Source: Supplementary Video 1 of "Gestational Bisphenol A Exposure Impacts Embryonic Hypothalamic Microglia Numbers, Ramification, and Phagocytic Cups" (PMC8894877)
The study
The authors feed pregnant mice a control diet or a diet containing bisphenol A (BPA), a plasticizer, from embryonic day 0.5 (E0.5) to E15.5, and examine the microglia, the resident immune cells of the brain, in the embryos.

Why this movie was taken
It is the control (no BPA) example for live imaging. A 350 µm thick E15.5 brain slice containing the hypothalamic paraventricular nucleus was cultured at 37°C and imaged on a confocal microscope (ZEISS LSM 880 with Airyscan). Embryos are Cx3cr1-CreERT2; Rosa26-tdTomato, with Cre induced at E11.5 and E12.5, so microglia carry the red fluorescent protein tdTomato, shown here in white on black. Embryo sex was not determined. Imaging sessions lasted 5 h; the frame interval is not given, and it is not stated that this clip covers the whole session. Single panel, no scale bar. The file is a screen recording: the player controls and 7 s counter at lower right are not experimental time.

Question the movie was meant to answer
How do the shape, processes and behaviour of individual microglia change, if at all, over time in a control slice?

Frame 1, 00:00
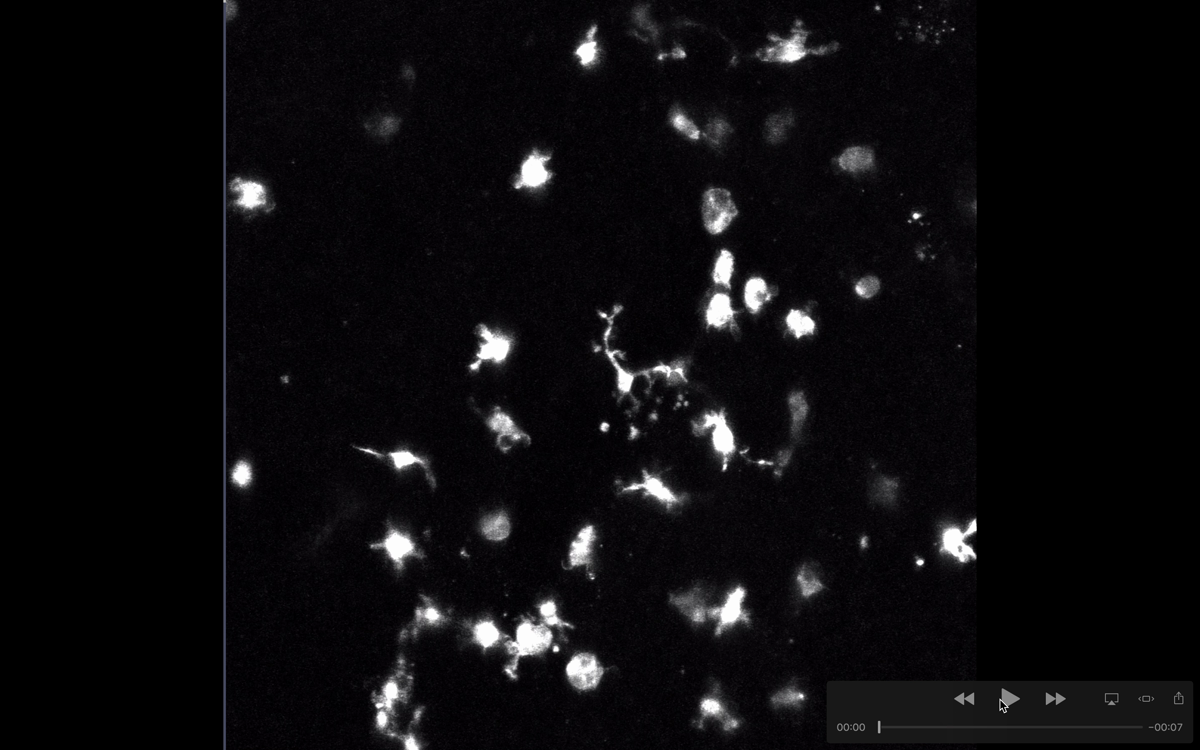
These are embryonic microglia, the brain's resident macrophages. They are known to descend from yolk-sac progenitors that enter the neural tube around E9.5, then spread and divide. Cre activity at E11.5 to E12.5 permanently switched on tdTomato in Cx3cr1-expressing cells, so the reporter fills each cell's cytoplasm, while neurons and progenitors stay dark; some labelled cells could be border macrophages. At this age, microglia in other brain regions crawl, extend actin-driven processes and engulf dying cells and progenitors. The control slice asks how much of this each cell does without BPA, as a baseline for exposed embryos.

The population is immature and mixed in form. Most cells are amoeboid, with compact bodies and short, stubby protrusions, while a bipolar cell and a central cell with two long, branched arms are more elaborate. Several appear phagocytic: the central cell bears thin-walled loops around unlabelled spaces, a neighbour ends in a ring-shaped cup, and a large round cell contains dark vacuoles, probably phagosomes, although cargo is not labelled. Small tdTomato-positive fragments near the central cell may be debris or process tips from another plane. Slicing injury may already have activated some cells. One frame cannot show which cells are moving or engulfing.

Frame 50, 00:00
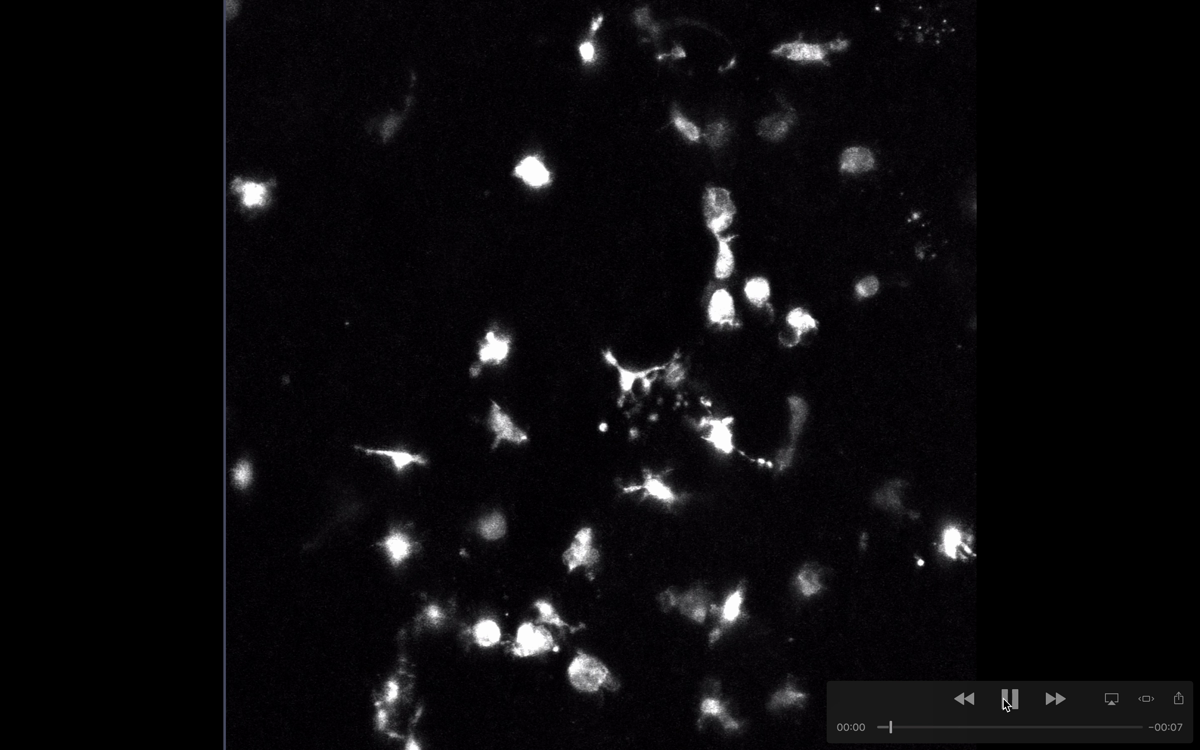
The microglia are rebuilding their edges much faster than they move their bodies: most somata hold position while protrusions grow and collapse, probably through local actin assembly and actomyosin contraction. The central cell first bends its long arm, then withdraws it to a stub but keeps the thin loops beneath its body, so it is retracting selectively rather than rounding up. The bipolar cell also shortens one process. Meanwhile a cell near the top sends out a knob-tipped process, and one in the central column narrows and reaches the large cell above, though real contact is unproven in one plane.

Cups are equally short-lived. The neighbour's ring disappears as the cell becomes angular, while a cell beside the column forms a new loop. These could be failed or completed phagocytosis, macropinocytosis or membrane ruffles, so my earlier phagocytic reading of that ring is weaker. The large round cell's vacuoles become less distinct as it pushes out a blunt lobe; focus or reorganisation could explain this, and digestion is not shown.

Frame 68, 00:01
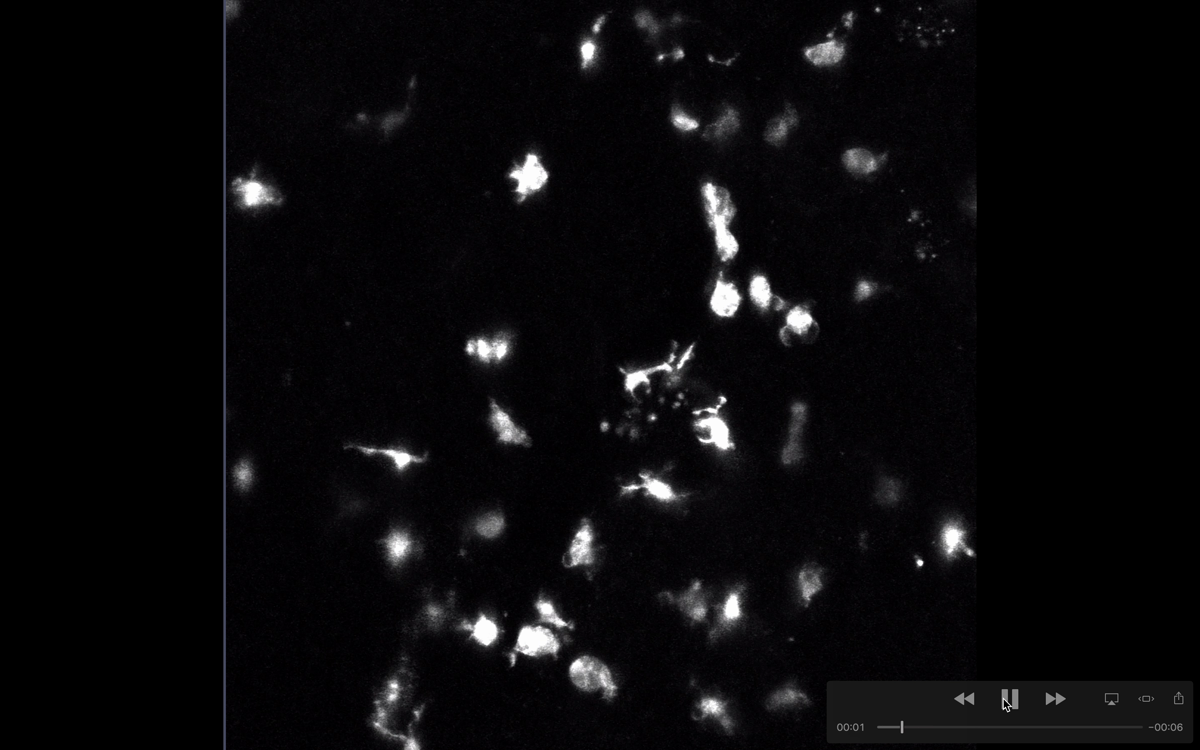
The microglia are redirecting their protrusions, and a few now move their bodies too. The central cell's closest neighbour, across the fragments (a different cell from the ring-ended one), draws in a long, beaded process step by step while growing a hooked one on the opposite side, toward the tdTomato-positive fragments, and its body opens into a cup. This polarity switch probably reflects actin assembly shifting to a new front; attraction to debris is only a guess. The central cell shortens one arm, branches the other and loses most of its thin loops, so those were transient too. Near the top, an elongated cell moves just over one body width toward its leading process and then becomes compact, consistent with crawling by rear contraction.

In the column, the small bright cell presses against the large paler cell above it, and a bright streak now crosses the paler cell's outline. This is probably the small cell's leading process passing over or under its neighbour; fusion is not shown. A nearby cell keeps its loop and gains a second, so I was wrong to call all cups short-lived. The large round cell's vacuole is distinct again, arguing against completed digestion.

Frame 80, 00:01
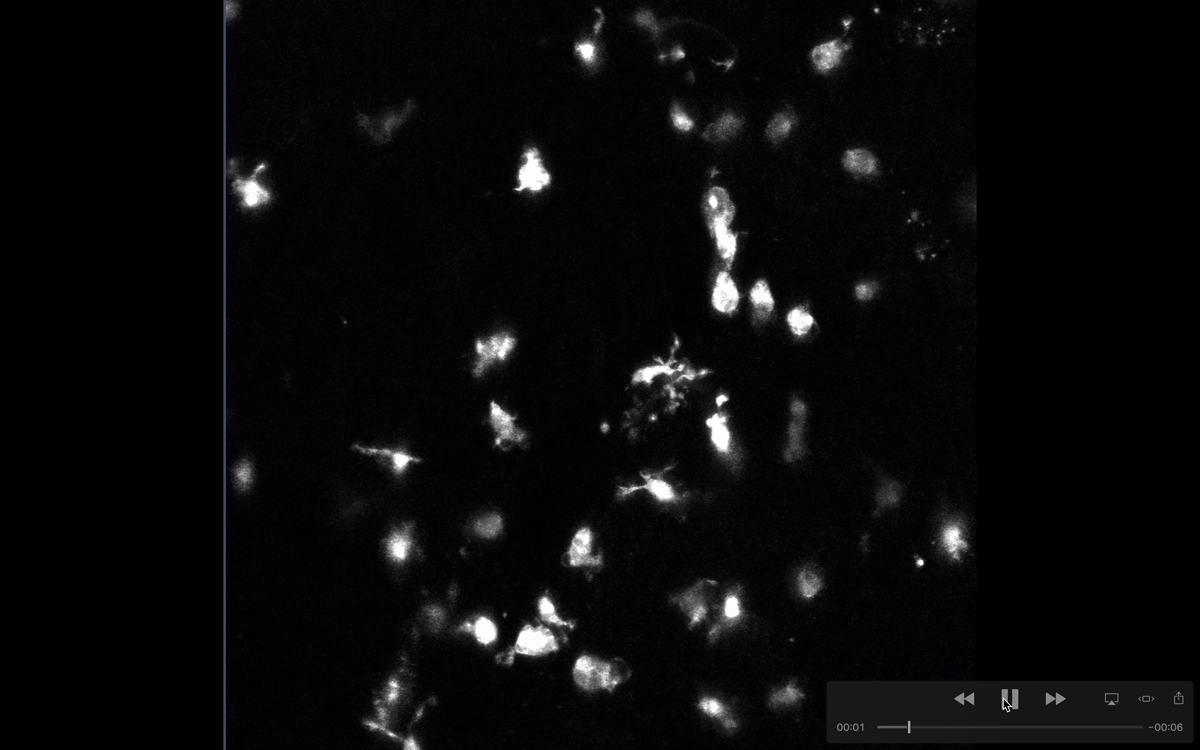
The microglia keep swapping one set of protrusions for another while most bodies stay put, as expected if membrane and actin are continually recycled between fronts. The central cell begins to break that rule: its body stretches and slides about half a body width into its side arm, as if following a leading process. It also regrows branches and spreads a lacy network beneath its body into the tdTomato-positive fragments. Some "fragments" may therefore be its own processes crossing the focal plane, though it could also be contacting debris. Its neighbour pulls its hooked process back to a knob, and its cup disappears as the body narrows, so that turn toward the fragments was brief.

The cell beside the column loses one loop, then most of the other, and rounds up: its cups lasted longer than others but were still temporary, and no captured cargo is visible. In the column, the small bright cell spans the space between its neighbours: its streak reaches the far edge of the paler cell, and a thin strand at its rear briefly bridges to the lowest cell, then shortens. This suggests contact or traction, but not fusion. The large round cell reshapes its side lobe into a rounded, thin-walled pocket, perhaps a new cup.

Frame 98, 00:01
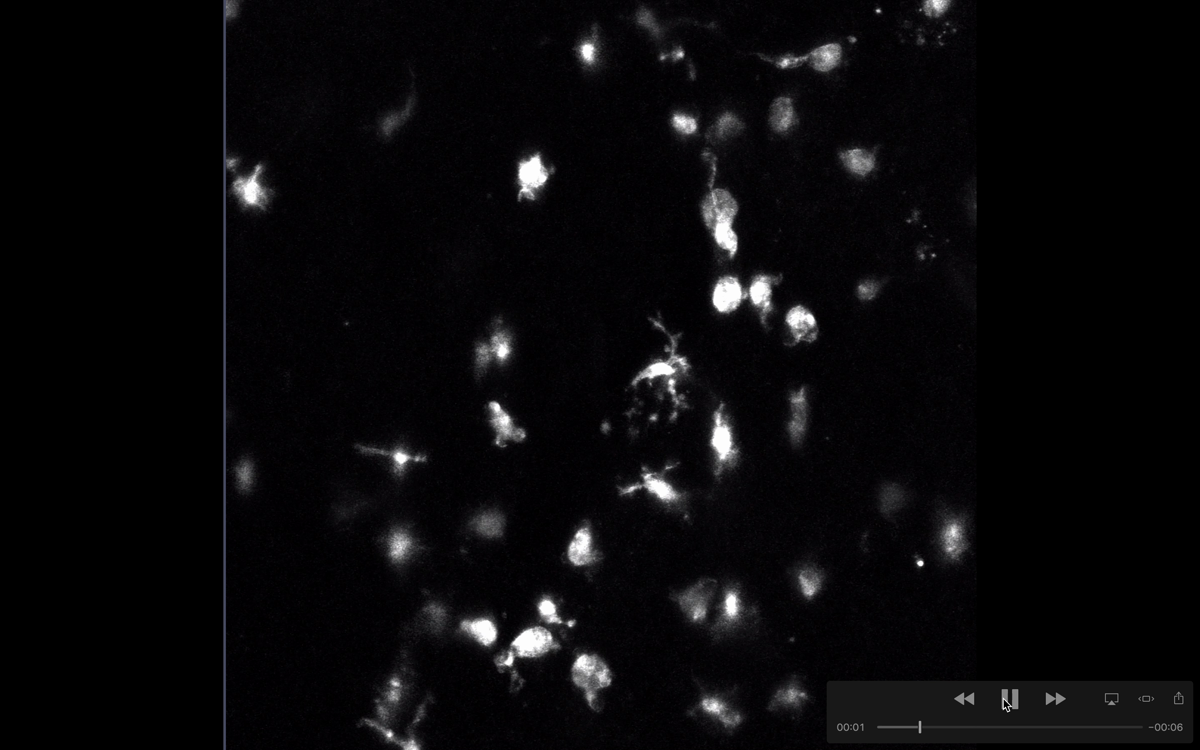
The microglia keep cycling between compact and protrusive states. The bright cell left of the column draws in its pointed front, becomes almost spherical, then sprouts new protrusions. Rounding can precede mitosis, but this cell resumes ruffling as one body, so a brief contractile reset is more likely. The central cell's neighbour does much the same: it throws out a side hook, retracts it and its knob, then stretches into a spindle.

The central cell pulls in its side branches and extends a forked arm away from the fragments, so its probing is not confined to them. Its body meanwhile slides roughly another half body width along the former side arm, so this is slow relocation as well as probing. In the column, a thin line runs from the small bright cell across the paler one and lengthens as a process beyond it. The process therefore probably belongs to the small cell and leads its body. The lowest cell rounds up, loses its bridge to the small cell, and nearly touches the cell beside it.

Near the top, a round cell rapidly gains a long process with a swelling, unless another cell's process overlaps it. The large round cell loses its side pocket and forms a tapered lobe, but keeps dark vacuoles; uptake remains unproven.

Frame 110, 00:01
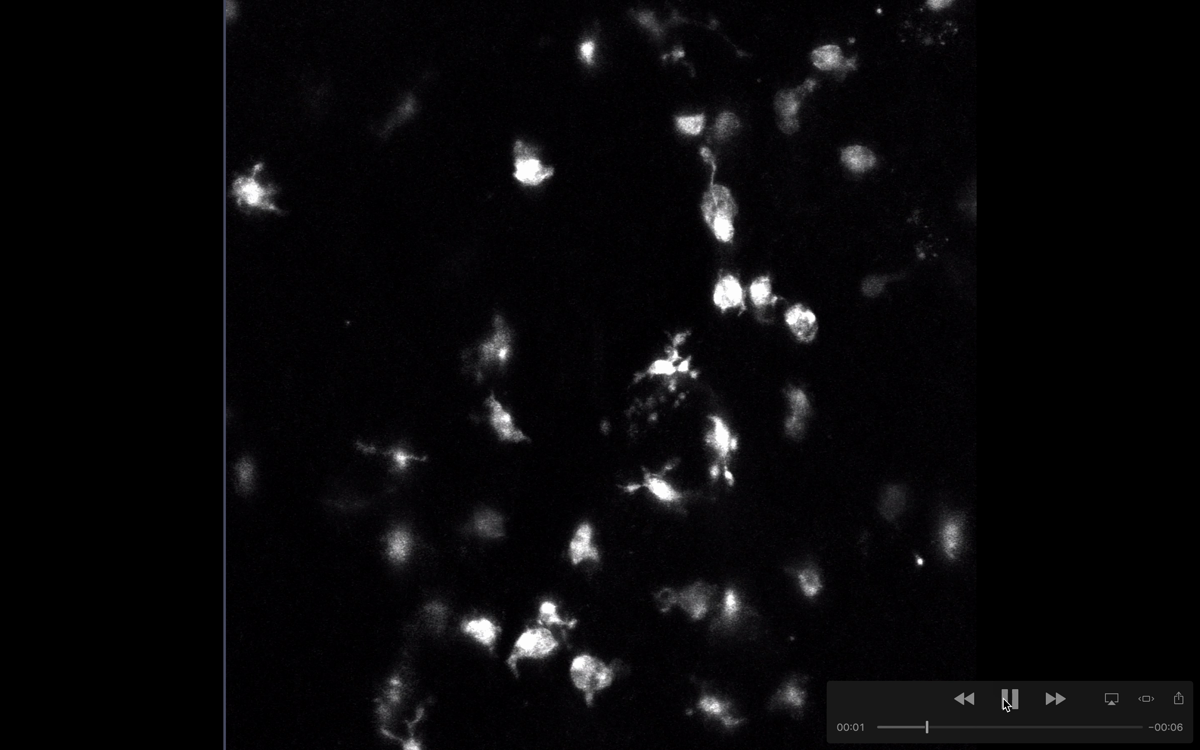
The microglia replace much of their protrusive surface within what appears to be one acquisition step, so the order of these changes is unresolved. The central cell collapses its forked arm into a short, knobby branch, probably by actin disassembly and contraction. The beaded strand beneath it also breaks up, but scattered spots remain. This suggests that the strand was partly its own process, while some spots are separate debris or out-of-plane tips.

Its spindle-shaped neighbour shortens its leading point and gains bright knobs at the opposite end, another brief polarity change. In the row beside the column, the middle cell drops its trailing process and sends a thin one toward the outer cell, whose lower loop closes into a rounder outline. Dark spaces remain inside, but no cargo is identifiable.

Near the top, the long process with a swelling vanishes, leaving its round cell in place; retraction, or a second cell leaving the plane, could explain this. A lower, fainter cell grows a ring-tipped protrusion, so cup-like forms keep appearing.

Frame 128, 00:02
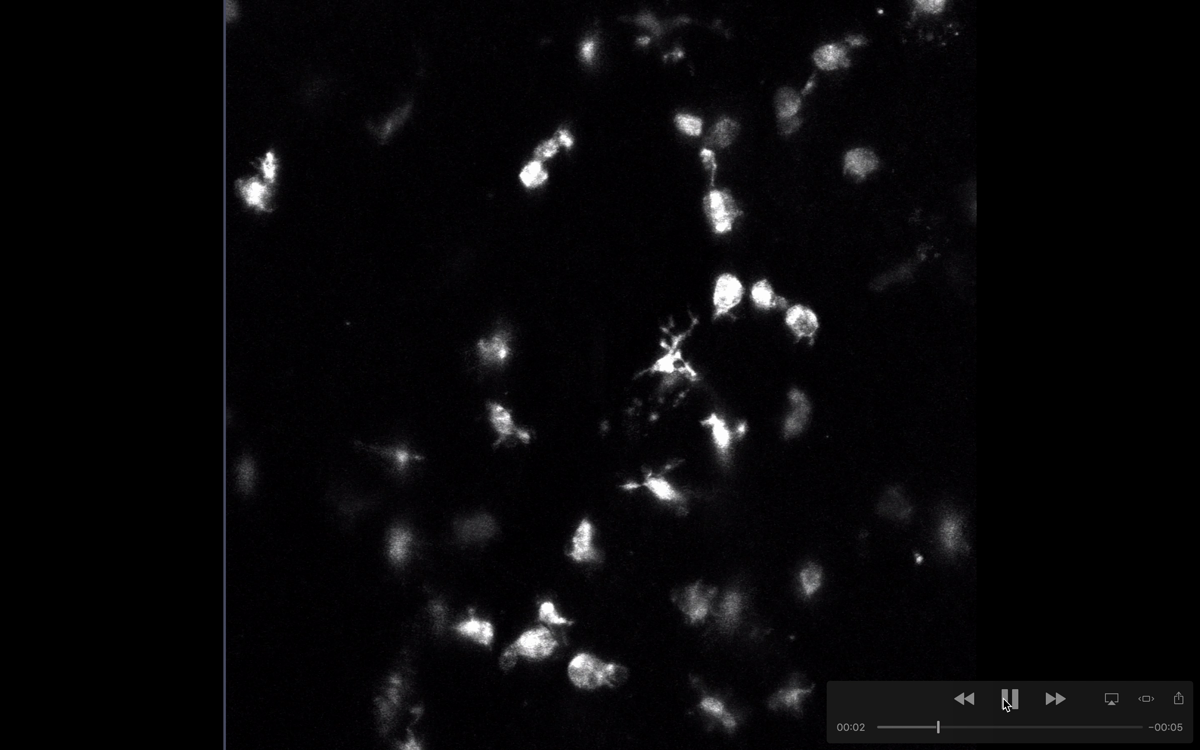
The microglia switch from compact to polarised forms by sending cytoplasm into new fronts. The clearest case is the bright cell left of the column: it rounds up, sprouts a fine branched tuft, then fills it into a chain of lobes while its body stays behind. Branching before filling suggests actin-led exploration followed by contractile flow into the front. The unequal, linked lobes do not demonstrate division, and a body shift has not yet followed.

The central cell regrows its collapsed branch into a forked arm. A loop appears around a dark space beside its body, lasts at least two acquisition steps, then opens into a lattice, so this looks like transient enclosure rather than confirmed uptake. The fragments below remain scattered. Its neighbour draws its knobs into a rod, then puts out side arms at the other end.

In the column, the small bright cell's body now slides almost entirely into the paler cell's outline, still joined to the knob-tipped process ahead of it. The pair looks like one compact cell, but the two brightnesses stay distinct, so the small cell is probably passing above or below its neighbour. The large round cell extends a new side lobe, while the lower faint cell's ring-tipped protrusion disappears.

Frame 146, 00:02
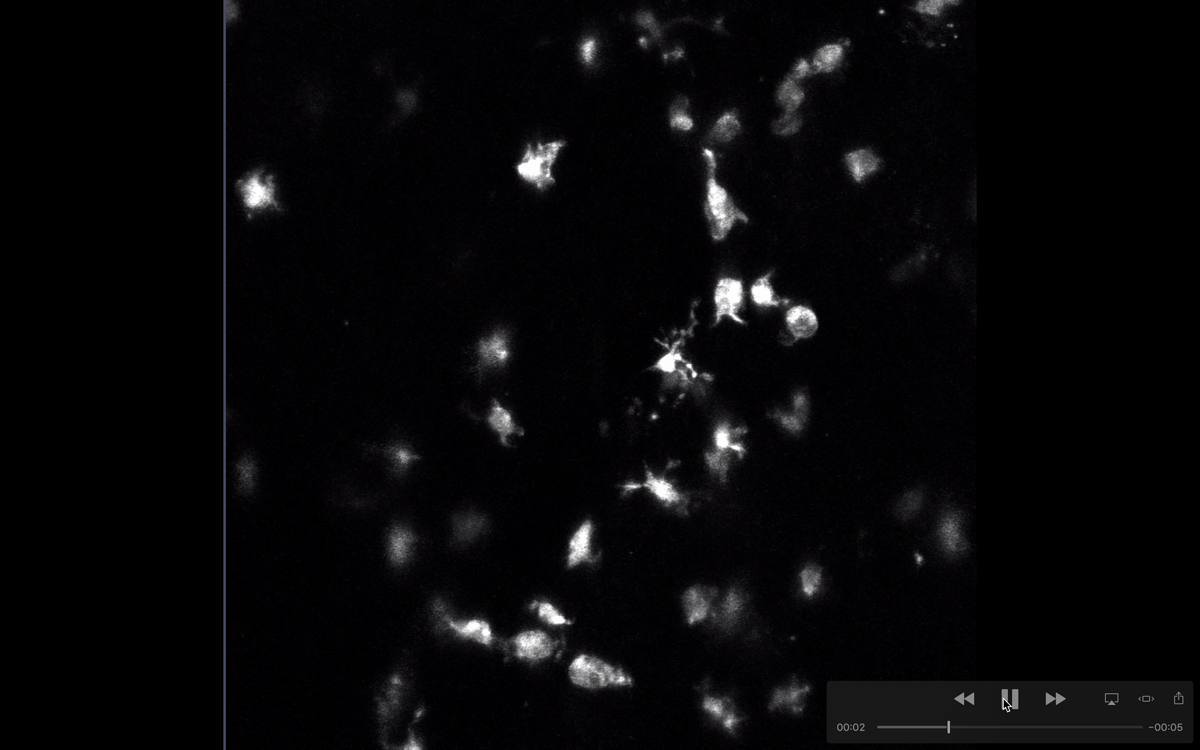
The bright cell left of the column tests a new front, then takes it back. Its chain of lobes becomes a dumbbell, two dense ends joined by a thin-walled bridge, then shortens over about two steps into one jagged body close to where it started. The dumbbell resembles late division, but the halves merge again, so this was probably cytoplasm pushed forward, then recovered by actomyosin contraction. The body shift that polarity might have predicted barely occurs.

The small bright cell in the column does the opposite: it moves its body out of the paler cell's outline and into the base of the knob-tipped process, whose curled tip straightens. The paler cell, left behind, adds a side spike. A process that leads and a body that follows make this real crawling. Below, the lowest column cell sprouts two thin legs, and the middle cell of the row raises a spike.

The central cell's forked arm thins into beads while knobby branches grow on its opposite side, supporting the view that some isolated spots are process segments. Its neighbour rounds up, then re-forms as a short-armed star. The large round cell broadens its lobe into a taper; uptake is still unproven.

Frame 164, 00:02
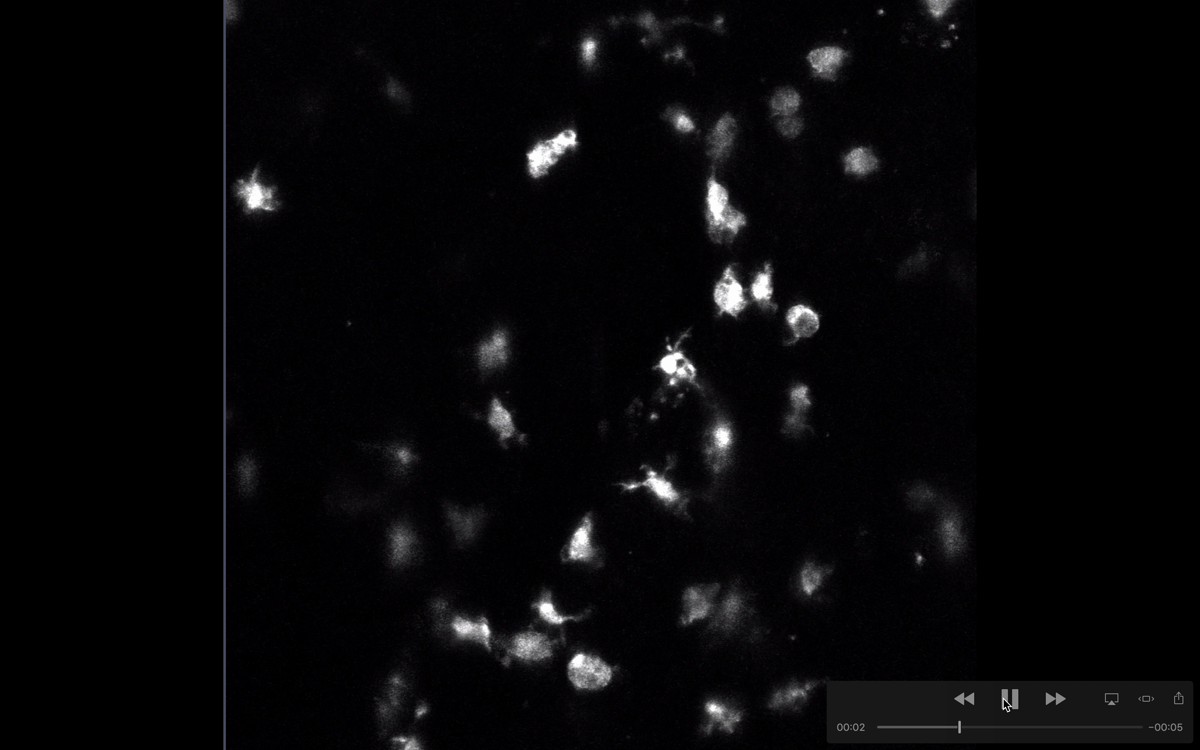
The microglia mostly pull in their protrusions, but the bright cell left of the column pushes out again on the side where its last front collapsed. It fills a blunt lobe stepwise into a rod with a ring-shaped tip, and its body now edges that way. Its polarity therefore probably outlasts a single protrusion, so my "took it back" described a pause more than an abandoned direction.

The small bright cell completes its pass in the column. It shortens its knob-tipped process over several steps, and its body now sits beyond the paler cell, which lies lobed behind it. It has travelled more than three of its own body widths since 00:00, so here the shortening process ends a successful advance. The lowest column cell loses its legs, forms a thin-walled pouch there, then loses that and raises a spike at the opposite pole. The central cell shortens its beaded arm and closes loops around small dark spaces, while its neighbour drops its arms and grows blurred, probably leaving the focal plane. A faint strand lies between them, but contact is unproven.

The large round cell retracts its taper into a sphere, dark vacuoles still inside. In the upper chain, the link to the top cell disappears, leaving two touching round bodies; separation fits, and division is not shown.

